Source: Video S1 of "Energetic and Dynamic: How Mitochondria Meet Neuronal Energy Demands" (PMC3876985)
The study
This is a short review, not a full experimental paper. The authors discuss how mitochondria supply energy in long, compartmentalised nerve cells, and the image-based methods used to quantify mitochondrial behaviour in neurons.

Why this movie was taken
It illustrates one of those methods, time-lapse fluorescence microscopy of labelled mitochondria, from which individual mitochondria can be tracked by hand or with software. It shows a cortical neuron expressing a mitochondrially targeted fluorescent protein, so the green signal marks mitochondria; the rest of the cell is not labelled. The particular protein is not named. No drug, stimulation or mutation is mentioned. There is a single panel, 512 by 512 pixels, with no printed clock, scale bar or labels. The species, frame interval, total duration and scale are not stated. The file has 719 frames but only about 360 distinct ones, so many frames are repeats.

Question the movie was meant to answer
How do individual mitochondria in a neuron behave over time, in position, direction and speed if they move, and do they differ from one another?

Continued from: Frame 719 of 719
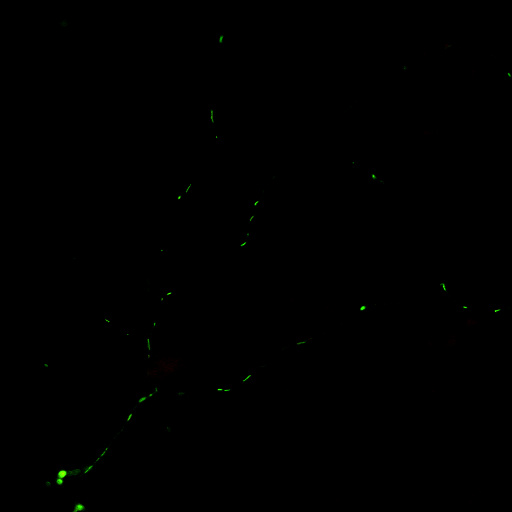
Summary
The neuron supplies its long, branched processes with separate mitochondria, parking many and moving others in both directions. Kinesin and dynein are known to drive such transport elsewhere; motors and tracks are unlabelled here. Between frames 1 and 3 some mitochondria gain a second, longer-wavelength signal, probably by local photoconversion. In several encounters a tagged and an untagged mitochondrion become one evenly dual-signal rod and then two pieces with the same mix, as expected of fusion followed by fission: at the upper fork (frames 35–45), in a thin process near the first branch (73–85), far along the upper neurite (197–203) and at the upper docked site (433–465). Two tagged organelles above the first branch stay docked for hundreds of frames while others pass. The upper one mixes at about frame 441, and its pieces later leave their site. The lower one is diluted by an untagged rod at about frame 529 and moves off, leaving an untagged dot. At frame 719 the distribution is still patchy, although many occupants have changed. Times are frame numbers because the frame interval is unstated.

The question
The movie answers well in kind, only partly in numbers. Mitochondria clearly differ: about two-thirds have a counterpart within half a typical rod length in the next image, whereas runners cover two to three rod lengths per image (the daughter at 85–93). Some pause or reverse, as does the dual-signal daughter that leaves the upper docked site, turns back near frame 489 and later runs outward again. Docked organelles above the first branch contrast with a pair travelling outward in step on the right branch (295–299) and unequal advances at the far upper end (511–513). Speeds in physical units cannot be obtained without scale and interval. Neurite polarity is unproven, parallel processes overlap, and many identities of fast movers are inferred.

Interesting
1. Most contacts leave tags separate, yet at least four mix them and then divide, sometimes within a few images. In the article's companion movie, two organelles overlap for about a hundred frames and separate unmixed before gradually mixing later, so overlap alone is not fusion. In fly motor axons most combined fusion and fission events joined a stationary and a moving mitochondrion (PMC4705540). I am fairly confident of the mixing, but not of what selects partners. Test: photoconvert single mitochondria, image volumes rapidly, and compare with mitofusin or OPA1 depletion.

2. Two mitochondria stayed side by side without mixing (about 319–391), and thin processes run closely parallel here, so some apparent neighbours may lie in different processes. Local anchors could equally hold them. Turnover at parking places is clear; the cause is a guess. Test: label membranes to separate processes, add syntaphilin and presynaptic markers, then remove syntaphilin.

3. The bright mass changes from curved (frame 1) to rounded (71), curved (203), rounded (291), curved (509) and two-lobed (from about 565). It is only about twice a typical rod in length and neurites continue past it, so it is not a cell body; a remodelling swelling or degenerating material remains possible. Test: add membrane, viability and membrane-potential dyes, with unilluminated controls for phototoxicity.

